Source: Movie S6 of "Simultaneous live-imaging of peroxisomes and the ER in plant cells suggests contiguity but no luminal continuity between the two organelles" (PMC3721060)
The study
The authors film peroxisomes and the ER at the same time in living Arabidopsis thaliana seedlings carrying fluorescent markers for both, to examine how the two organelles relate in space and in movement.

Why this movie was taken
It is one of several two-colour confocal time-lapses of hypocotyl cells of the apm1-1 (drp3a) mutant, whose peroxisomes divide inefficiently and are abnormally long and tubular, giving a larger area to compare with the ER. No drug or cold treatment is mentioned for it. Green is GFP-PTS1, in the peroxisome interior (matrix); red is RFP in the ER lumen. Green and red are overlaid in a single panel; overlap looks yellow. Faint blue is not explained for this movie (in a rendered figure of the paper blue is chloroplasts). The caption gives 40 frames over about 3.5 min, roughly 5 s apart; the file holds more frames, so some are probably repeated or blended. No clock or scale bar is visible in the frames supplied.

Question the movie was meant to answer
How do the shape and position of a tubular peroxisome and the arrangement of the nearby ER change over time, and are these changes related?

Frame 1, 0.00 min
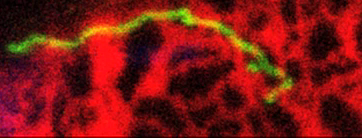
In this hypocotyl cell, a single greatly elongated peroxisome lies along the ER in what is probably the thin cytoplasm between vacuole and plasma membrane. Peroxisomes import matrix enzymes carrying a PTS1 signal, so GFP-PTS1 fills their interior; RFP fills the ER lumen. In plants, the dynamin-related protein DRP3A helps pinch elongating peroxisomes apart. In apm1-1 that step is impaired, leaving long tubules that offer an extended surface to compare with the ER. Both organelles normally move and remodel largely through actin and myosin, neither labelled here, so the movie asks whether their rearrangements go together.

At the start, GFP-PTS1 runs almost unbroken along the tubule, suggesting one extended compartment, though very narrow constrictions or abutting peroxisomes cannot be excluded. The ER forms broad, cisterna-like areas and narrower strands around lumen-free gaps. The peroxisome arches along ER margins, and its hooked end bends around one small gap, as if following the mesh. A short spur near that end may be a branch, a fold or a neighbouring peroxisome. Signals overlap in stretches rather than continuously, consistent with intermittent close apposition; at this resolution overlap shows neither membrane contact nor lumenal continuity, and one frame cannot show whether either organelle shapes the other.

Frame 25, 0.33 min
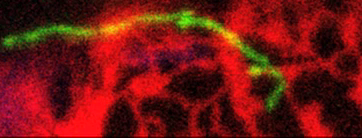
The peroxisome pulls taut while the ER beneath it reorganises, and its overall arch persists. The wavy free limb straightens within about ten seconds, slides outward, then partly draws back, as expected if a pull along its length, probably actin-myosin based, tightens and relaxes. At the opposite end the hook first folds up, then swings out along the rim of a lumen-free gap.

At 0.27 min, as the free limb slides outward, a break in GFP-PTS1 opens at the bright knob, then closes. This weakens my single-compartment reading: the knob may be where two peroxisomes overlap end to end, though a thin constriction or brief loss of focus is possible.

The broad ER strand narrows near the peroxisome and widens farther away, while ER fills in beneath the arch and a new gap opens deeper in the mesh. Overlap persists where this strand meets the tubule, so some ER-peroxisome association survives remodelling; which organelle leads cannot be told.

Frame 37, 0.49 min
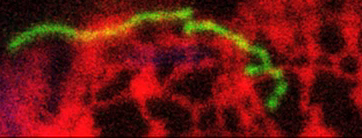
The elongated structure now looks like at least two peroxisomes lying end to end, which corrects my earlier single-compartment reading. By 0.41 min the bright knob resolves into two overlapping tips, and by 0.49 min they form a clear step with less overlap. GFP-PTS1 matrix is not seen spanning the step, though a very thin bridge or folded link cannot be excluded. Incomplete division or chance abutment could both produce this arrangement.

The free limb relaxes from its stretched state: its tip draws back and it bends into a wave. Its dip lies where the broad ER strand meets it. That strand first straightens and shifts toward the free end, then turns patchy as its lumenal RFP weakens, and the overlap zone shifts the same way. Peroxisome and ER therefore change together here, consistent with tethering or a shared actin-myosin pull. At the other end, the spur projects more distinctly and the hook kinks around its small ER gap.

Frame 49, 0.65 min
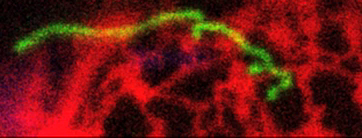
The two overlapping peroxisomes now slide together toward the hooked end. The free tip and both tips at the step shift by similar amounts in two moves, at 0.57 and 0.65 min, while ER gaps beyond the hook barely move, so drift of the whole field is unlikely. They are probably linked, by a thin bridge or tether, or carried by the same actin-myosin or cytoplasmic flow. The hook folds tighter as its bend moves outward and its end draws back, perhaps because the end is held near the ER gap. The long limb's dip becomes shallower.

The ER remodels faster than the peroxisomes. The weakened strand refills at 0.57 min, then dims as a gap separates it from a neighbouring arched strand at 0.65 min. The compact ER patch spreads into a branched junction, and a gap opens under the arch. Overlap persists along the dip, yet the deeper ER reorganises without matching peroxisome changes, so coupling appears local and partial.

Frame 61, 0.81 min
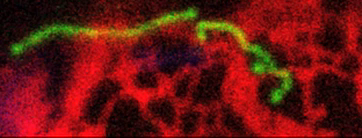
The two peroxisomes now part, the strongest evidence yet that they are separate. By 0.73 min the long one slides toward its free end while its neighbour's tip stays put, so their overlap shrinks to a touch. By 0.81 min its inner end straightens and swings away, the neighbour's hooked tip shifts the other way, and a gap without GFP-PTS1 opens between them. This weakens my idea that a link carried them together; a shared pull or flow, or a tether since released, fits better. A very thin, matrix-poor bridge remains possible. At the far end, the spur folds against its shaft and the hook opens.

The ER consolidates into a broad strand beneath the shorter peroxisome, and the strand at the long one's dip refills. Deeper, a small gap becomes ringed by ER, and by 0.81 min new strands subdivide the large gap beside it. Overlap persists at the dip and along the shorter peroxisome, so association probably survives local ER turnover, although neither organelle clearly leads.

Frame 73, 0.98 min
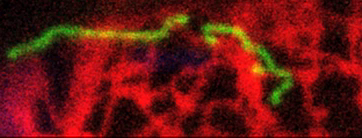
The two peroxisomes make and break contact: their facing tips meet again at 0.90 min, then part more widely by 0.98 min. So the separation at 0.81 min was reversible, and repeated encounters fit neighbours moving independently better than a lasting link. The long one's inner end draws back and kinks sharply as its free tip slides outward and its dip flattens along the ER, probably under uneven pulling or local anchoring.

Beneath the shorter peroxisome, the broad ER strand expands toward the hook by 0.90 min, shrinking the lumen-free gap there and meeting the hook's tip, then narrows and leaves that tip free. The spur's knob stays almost in place as its overlap with ER grows, and it remains on the strand's edge after the narrowing, with only a faint link to its shaft. This could be a tethered point, or a small separate peroxisome. Deeper ER breaks its arches into patchy junctions without a matching peroxisome change, so coupling still looks local.

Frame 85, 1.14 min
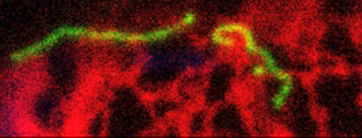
The long peroxisome and the ER beneath it change shape together here, again without showing which leads. By 1.06 min ER fills the spaces between neighbouring strands into a broad, probably cisternal area, while the tubule's kink moves away from its inner tip and comes to lie near that area's edge. By 1.14 min lumenal RFP thins beside the tubule, and the kink relaxes into a smooth, shallow dip. Shared actin-myosin forces or local tethering could explain this.

The peroxisomes stay apart. The shorter one's near end curls into a tighter hook around an ER patch by 1.14 min, with more overlap along its curve, perhaps wrapping a locally anchored ER domain. Its far hook opens.

The spur's knob holds position while the ER beneath it thins and their overlap falls. This weakens my idea that the strand's edge tethers it; another anchor, or a thin ER remnant, could hold it.

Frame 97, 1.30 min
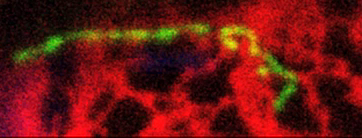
The long peroxisome straightens and its matrix becomes unevenly distributed. Its dip flattens in two steps, at 1.22 and 1.30 min, as the inner tip swings down toward its neighbour while the free tip barely moves, and its visible length grows by about 5%. This fits a pull on the inner end, probably actin-myosin based, against a held outer end. GFP-PTS1 brightens at the outer bend by 1.22 min and at inner sites by 1.30 min, with thinner, dimmer stretches between. Total GFP-PTS1 along the tubule does not fall, so matrix redistribution in a stretched tubule fits better than a focus shift; constriction without fission remains possible. The two peroxisomes come closer but stay apart.

The shorter peroxisome's near hook becomes angular and its tip turns inward, as the ER below consolidates into a broad strand; its far hook opens into a V. The spur's knob stays near the strand's edge as the strand refills, consistent with a persistent anchor.

Under the straightening tubule, lumenal RFP thins, yet patches of overlap persist. Deeper, an ER patch splits into fine strands, then regroups into thick junctions without an obvious peroxisome counterpart, so coupling still looks local.

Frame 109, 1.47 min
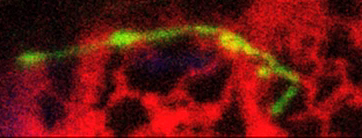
The long peroxisome's matrix shifts rather than staying in fixed beads, so its swellings are probably transient. By 1.38 min the outer-bend swelling has gone as that limb straightens and thins, and GFP-PTS1 is concentrated at two inner sites. By 1.47 min one large swelling lies near an ER strand and a smaller one at the free tip, with the limb between them dimmed to about a third of the tubule's mean. Total GFP-PTS1 falls by less than a tenth, so matrix flow or uneven stretching fits better than defocus, and the moving swellings argue against fixed division sites.

ER fills in beneath the straightened limb by 1.38 min, then a lumen-free slit divides this broad area by 1.47 min while the tubule largely holds its line. Association here thus survives a sheet-to-strand change.

The shorter peroxisome's near hook collapses into a compact body over ER, and the neighbours' tips meet again, another reversible encounter. Its shaft straightens, and a GFP-PTS1 break appears at the far elbow: perhaps a thin constriction, an out-of-focus bend or two abutting peroxisomes. The spur's knob barely moves as the ER strand beside it narrows, again suggesting an anchor.

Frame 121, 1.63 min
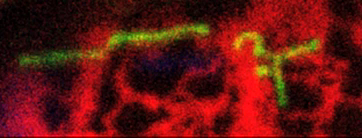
The shorter peroxisome unfolds into a branched outline. By 1.55 min its compact body opens back into a hook over the ER, its far limb lies closer to the ER strand, and a new arm reaches outward across the ER; by 1.63 min that arm is longer and the limb straighter. The earlier GFP-PTS1 break at the elbow now looks more like an abutment of two peroxisomes, with one end swinging outward as the other slides along the shaft. Extension of a true branch, or unfolding of a loop, remains possible.

The long peroxisome separates from its neighbour again, and the gap widens through 1.63 min. Its bright swellings spread out and the near-empty outer neck refills, though matrix stays denser in the inner half, again supporting transient swellings over stable division sites. It then kinks where an ER strand crosses it, perhaps a local anchor.

The ER strand beneath the hook broadens as the hook opens, and the new arm follows ER, consistent with shared forces or tethering. The knob still holds its place at the strand's edge. Deeper ER merges into an oblique strand, then reopens into arches without a clear peroxisome counterpart.

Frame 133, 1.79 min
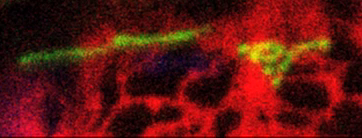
The shorter peroxisome's branched outline rearranges mainly by sliding and folding. By 1.71 min its inward limb shortens sharply as the hook over the ER broadens, while the outward arm keeps its length and shifts slightly outward. This suggests that limb and hook belong to one tubule being drawn past a separate, abutting arm. A second bright point now stands free between the hook and the knob, so the outline shows about five end-like points: more than one unbranched tubule can supply, unless some are folds. By 1.79 min the hook folds into a compact, looped cluster with strong ER overlap. The limb's tip has stopped retracting and leans toward the knob, which again barely moves, consistent with local anchoring.

The long peroxisome bends into a wave by 1.71 min as its inner tip lifts, then straightens by 1.79 min with that tip faint, perhaps thinned or out of focus. Its kink outlasts the initial weakening of the crossing ER strand, so that strand may not be its only anchor.

Beside the shorter peroxisome, the ER strand's base spreads into a broad area by 1.71 min, then small gaps reopen there. ER stays broad beneath the folding hook, but the deeper mesh again reorganises without a clear peroxisome counterpart.

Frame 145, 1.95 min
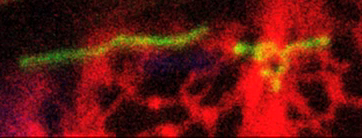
The long peroxisome stretches and recoils, moving matrix with it. By 1.87 min its inner tip extends as a faint thread while GFP-PTS1 gathers in one mid-tubule swelling; by 1.95 min the tip draws back and lifts, and the tubule becomes wavy and more evenly filled. The outer end barely moves. This favours a thinned tip over a focus shift at 1.79 min, and supports transient swellings; actin-myosin pulling against a held end is probable.

The shorter peroxisome's looped cluster compacts over ER by 1.87 min, leaving a narrow link to the knob region, then loosens into a ring by 1.95 min. Its outward arm and the knob region stay nearly still, while the broad ER strand spreads beneath and beyond them. Overlap there thus rises mainly because ER arrives, so it could be superposition as well as tethering.

The ER strand crossing the long tubule thickens as its waviness returns, but deeper arches again fragment into junctions and fine strands without a clear peroxisome counterpart.

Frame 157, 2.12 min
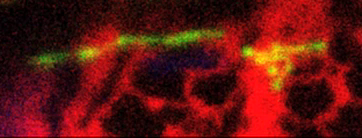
The long peroxisome now slides bodily toward its neighbour, so its outer end is not permanently held, as I had inferred. By 2.03 min its inner limb straightens and both tips shift inward; by 2.12 min they move further while the neighbour's facing end shifts about half as far the same way, as expected if actin-myosin pulls the tubule along its length. GFP-PTS1 also becomes discontinuous: a bright bead lies where the ER strand crosses, with a near-break on its outer side. A stretched, matrix-poor neck is likely, given earlier transient swellings and little change in total GFP-PTS1, but constriction remains possible.

That ER strand narrows, then resolves into two parallel strands, and the bead overlaps its upper part, perhaps a local drag point.

The shorter peroxisome's ring opens into a bar and a limb whose tip lies just beyond the knob, then recompacts. Two bright ends, knob and limb tip, therefore sit side by side here. A lumen-free gap opens just below the limb tip at 2.03 min and refills by 2.12 min, yet both ends barely move, suggesting anchoring that does not depend on all the surrounding ER. Deeper strands round into polygons around enlarging gaps, without a clear peroxisome counterpart.

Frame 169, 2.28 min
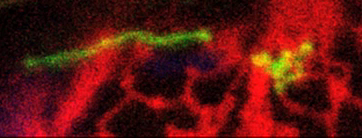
The long peroxisome reverses its slide and redistributes its matrix. By 2.20 min its outer tip extends outward while GFP-PTS1 breaks into several swellings, the brightest now on the inner limb; by 2.28 min the inner tip draws back and the tubule becomes wavy and almost evenly filled. The near-break therefore refilled, which favours a stretched, matrix-poor neck over fission. The bead at the ER crossing disperses, weakening my drag-point idea, although overlap persists there as the two parallel strands give way to one thick strand.

The shorter peroxisome gathers inward from both ends, so the gap to its long neighbour more than doubles. Its bar folds into a compact body over ER and its outward arm shortens by 2.20 min; by 2.28 min these parts cluster more tightly. Knob and limb tip line up as one beaded limb by 2.20 min and then merge into a single end, so which of the two persists cannot be told; I keep calling that end the knob.

The broad ER strand narrows away from this end, which moves little. A fine ER strand now curves from beside it across the former gap, so a thin ER junction could be its anchor, or a non-ER attachment could hold it.

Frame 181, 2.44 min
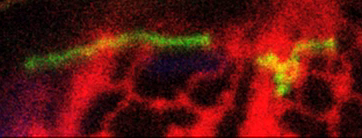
The shorter peroxisome unfolds again, so its earlier inward gathering was reversible. By 2.36 min its outward arm emerges from the cluster as an arc along ER bordering a small gap; by 2.44 min it is longer and straighter, while the end facing the long peroxisome barely shifts. Unfolding or outward pulling, probably actin-myosin based, fits better than bodily sliding. At 2.36 min the remaining cluster loops around an ER patch, and by 2.44 min overlap fills much of this loop, as if an ER domain is held there.

The knob narrows from its limb but stays in place. The ER below it reshapes from a curved strand into a patch and a rounded gap, so that strand need not be its sole anchor.

The long peroxisome's inner limb straightens, then sags slightly, while both tips stay nearly still. The ER strand crossing it broadens and becomes steeper, yet overlap weakens only briefly. Association therefore tolerates strand remodelling, without showing which organelle leads.

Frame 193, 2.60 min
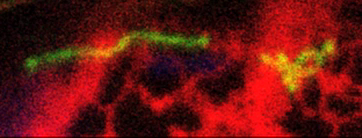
The two peroxisomes rearrange differently over changing ER. The shorter one's outward arm folds back by 2.52 min into a narrow loop with its tip drawn inward, while the loop around the ER patch flattens into a filled junction. By 2.60 min the arm's loop opens unevenly and its tip reaches outward again. Refolding of a flexible tubule, probably under actin-myosin pulling, explains this without fission. The knob shifts toward the arm and overlaps ER more, so its anchor now looks looser, or mobile, than I had inferred.

The long peroxisome first straightens, then by 2.60 min bends sharply where the broad ER strand crosses. Its tips barely move. The strand's base leans outward before this bend, and overlap weakens, then strengthens as the tubule dips, consistent with local tethering or a shared pull.

Between the peroxisomes, ER fills the long lumen-free slit into a broad, probably cisternal area, and the neighbouring gap becomes angular. The long tubule's nearby tip scarcely responds, so coupling again looks local.

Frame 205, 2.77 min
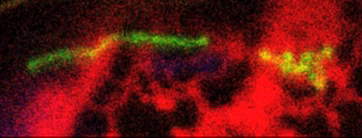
The shorter peroxisome moves its knob well outward in two steps, while its inner and outer ends stay nearly in place. By 2.69 min the knob lies between two ER gaps, little overlapped at its tip; by 2.77 min it reaches ER farther out and overlap returns, as the arm and junction refold into a zigzag. This corrects my fixed-anchor reading: the knob is either untethered or held by something mobile, perhaps a sliding ER junction. Retraction of one fold and emergence of another cannot be excluded between scans. ER thins where the knob had been, leaving a gap that flattens beneath the cluster, so peroxisome and ER rearrange together here.

The long peroxisome's bend stays sharp but travels outward along the tubule, with little tip movement. ER overlap beside it first brightens at 2.69 min, then falls on the inner side of the crossing strand by 2.77 min as that strand narrows. The strand's edge shifts much less than the bend, so a fixed tether at that edge is an incomplete explanation. Between the peroxisomes, a lumen-free slit opens along the broad strand by 2.69 min, then partly refills, yet the long tubule's nearby tip barely responds.

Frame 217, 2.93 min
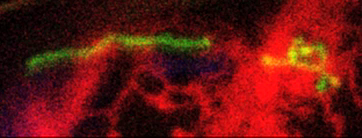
The shorter peroxisome unfolds its zigzag into loops while broad, probably cisternal ER spreads beneath it. By 2.85 min matrix concentrates beside its nearly stationary inner end, and an outer loop surrounds an ER patch. By 2.93 min that concentration has dispersed, leaving a narrow inner limb over ER and an angular ring farther out. Local anchoring of the inner end with pulling farther along could produce this, although several abutting peroxisomes remain possible.

The knob keeps its new position but loses most overlap at 2.85 min, then resolves into a small fork with overlap mainly on its outer arm. Its position therefore does not require continuous visible ER overlap. Meanwhile, ER fills much of the lumen-free gaps on either side of the broad strand, so some added overlap may simply be superposition.

The long peroxisome's crest rises and shifts outward by 2.85 min to lie directly over the top of the crossing ER strand, then moves most of the way back. The strand's edge shifts only about a fifth as far and does not visibly return, so a shared pull or tether is possible but the tubule clearly moves more than the ER. Its tips barely move. Deeper ER opens into small polygons without a clear peroxisome counterpart.

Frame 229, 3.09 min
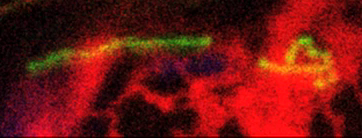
The shorter peroxisome keeps refolding while ER spreads into a broad, probably cisternal area beneath it. By 3.01 min its ring becomes an irregular fold and its outer end a continuous hook ending in the knob. By 3.09 min the fold opens into a triangular loop above a straight limb. My small fork was therefore probably a bent end, not a branch, although abutting peroxisomes remain possible. The inner end moves only slightly outward from the ER and loses some overlap, while overlap persists along the limb and returns at the knob. ER fills the gap below the loop, so much of this overlap could be superposition.

The long peroxisome's sharp bend shifts inward as the top of the crossing ER strand broadens, with overlap spreading there, then relaxes into a shallow slope. Its tips barely move, again fitting local tethering or a shared pull. Deeper ER opens and refills a small gap and merges others without a matching peroxisome change.

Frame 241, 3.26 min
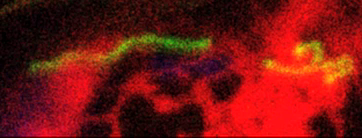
The shorter peroxisome now shows three apparent ends, which fits abutting peroxisomes or a branched tubule better than the single folded tubule I favoured at 3.09 min. By 3.17 min its triangular loop opens: one side lifts off the limb as a hook with a bright tip, while the outer part straightens and extends outward. By 3.26 min the hook persists, the outer part refolds into a compact ring, and the limb bows as its inner end shifts slightly outward. A hidden fold at the hook's tip remains possible.

ER spreads beneath the extending outer part by 3.17 min, then gaps deeper in the mesh refill into a broad, probably cisternal area. Limb overlap persists, though some may be superposition.

The long peroxisome steepens into an S-bend by 3.26 min as the crossing ER strand broadens and shifts toward the free end. Overlap spreads the same way, but the bend itself moves inward, opposite to the strand, while both tips barely move. A simple tether between bend and strand does not predict this; separate actin-myosin pulls, or ER spreading under the limb, fit better. Between the peroxisomes, a narrow ER gap rounds and enlarges without visibly moving the long one's nearby tip.

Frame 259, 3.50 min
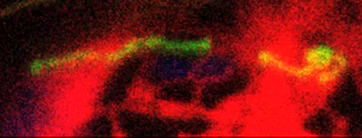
The shorter peroxisome gathers into a compact cluster as its hook folds down and its outer part draws inward by 3.34 min. By 3.42 min the hook's tip has merged into a bright body with the outer part curving around it, and by 3.50 min that body sits inside a ring-like arm, its upper side less overlapped by ER. Folding piles up GFP-PTS1 matrix, so the brightening needs no new import, but it hides whether this is a branch or abutting peroxisomes. The limb's inner end lifts and shifts toward the long peroxisome, then partly returns, so it is not firmly anchored.

The long peroxisome keeps its S-bend while both tips stay nearly still. The crest shifts outward at 3.34 min, then farther inward by 3.50 min. The crossing strand's upper edge spreads inward by 3.34 min, so ER again underlies the bend and overlap there rises; this agrees with a local tether or shared pull, but also with ER simply spreading beneath it. Between the peroxisomes, a rounded ER gap elongates along the broad ER's edge, and deeper arches flatten into a strand that thins, then thickens. The long tubule's tip scarcely responds, so coupling still looks local and partial.

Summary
In apm1-1 cells, peroxisomes divide poorly and grow into long, flexible tubules that probably move by actin-myosin pulling, although neither protein is labelled here. What looked like one tubule at 0.00 min broke briefly near 0.27 min and resolved into at least two by 0.49 min. They parted by 0.81 min, touched again at 0.90 and 1.47 min, then did not meet again: by 2.60 min the gap was about a quarter of the long one's length, mainly because the shorter one moved away.

The long peroxisome stretched by about 5% and recoiled (1.30–1.55, 1.87–1.95, 2.12–2.28 min) and slid once. It then mostly kept its tips in place while bending near a crossing ER strand. The shorter one unfolded from an arch into a branched outline (1.63 min), refolded repeatedly, moved one end outward (2.69–2.77 min) and became a compact cluster by 3.50 min. It showed more ends than one unbranched tubule should have, but branching and abutting peroxisomes were never distinguished; branching is described in a companion movie of this mutant.

The ER meanwhile switched between strands, polygons and broad, probably cisternal areas, which dominated beneath the shorter peroxisome by the end. Patches of overlap kept returning.

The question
The movie answers partly. Both organelles change within seconds, and some changes coincide locally. The long peroxisome's bend sharpened over the broad crossing ER strand at 2.60 min, and bend and strand edge shifted inward together at 3.01 min.

Coupling is incomplete. From 2.28 min the bend ranged nearly three times as far as the strand's edge, with no clear scan-to-scan agreement, and at 3.26 min bend and strand moved in opposite directions. Deeper ER reorganised throughout without matching peroxisome changes, and the knob held position as ER beneath it thinned and refilled (1.14–1.30 min). Late overlap on the shorter peroxisome rose largely as ER brightened all around it. Tethering, shared actin-myosin forces and chance superposition all remain possible. Neither organelle consistently leads, and overlap does not prove membrane contact.

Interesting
First, matrix swellings formed, moved and dispersed in the long peroxisome whenever it stretched, while its total GFP-PTS1 changed by less than a tenth. Beading therefore probably reflects stretching and matrix flow rather than committed division sites or loss of focus; sporadic dilations along apm1 tubules have been reported (PMC8990311). I am fairly confident. Fast z-stacks with membrane and DRP3B or FIS1 markers would test this.

Second, the two peroxisomes met end to end repeatedly, then separated. They could be recent division products, neighbours sharing a track, or partners once joined by a thin, matrix-poor bridge. The meetings are fairly certain, their cause is not. Photoconverting one peroxisome's matrix would reveal exchange, and a membrane marker would reveal a bridge.

Third, the long peroxisome's inner limb stayed close to a faint blue-channel body (0.98, 1.79, 2.60, 3.50 min), even where ER overlap was weak. Body and tubule drifted slowly the same way, as did the cell edge, so drift of the whole view explains much of this. If the body is a chloroplast, contact could still help hold the limb, but unstressed hypocotyl cells, including apm1, showed no sustained chloroplast-peroxisome proximity, and ER around the chloroplast could mediate it instead (PMC8990311). Confidence is low. Spectral confirmation of chlorophyll, 3D imaging and optical-tweezer pulling would test this.

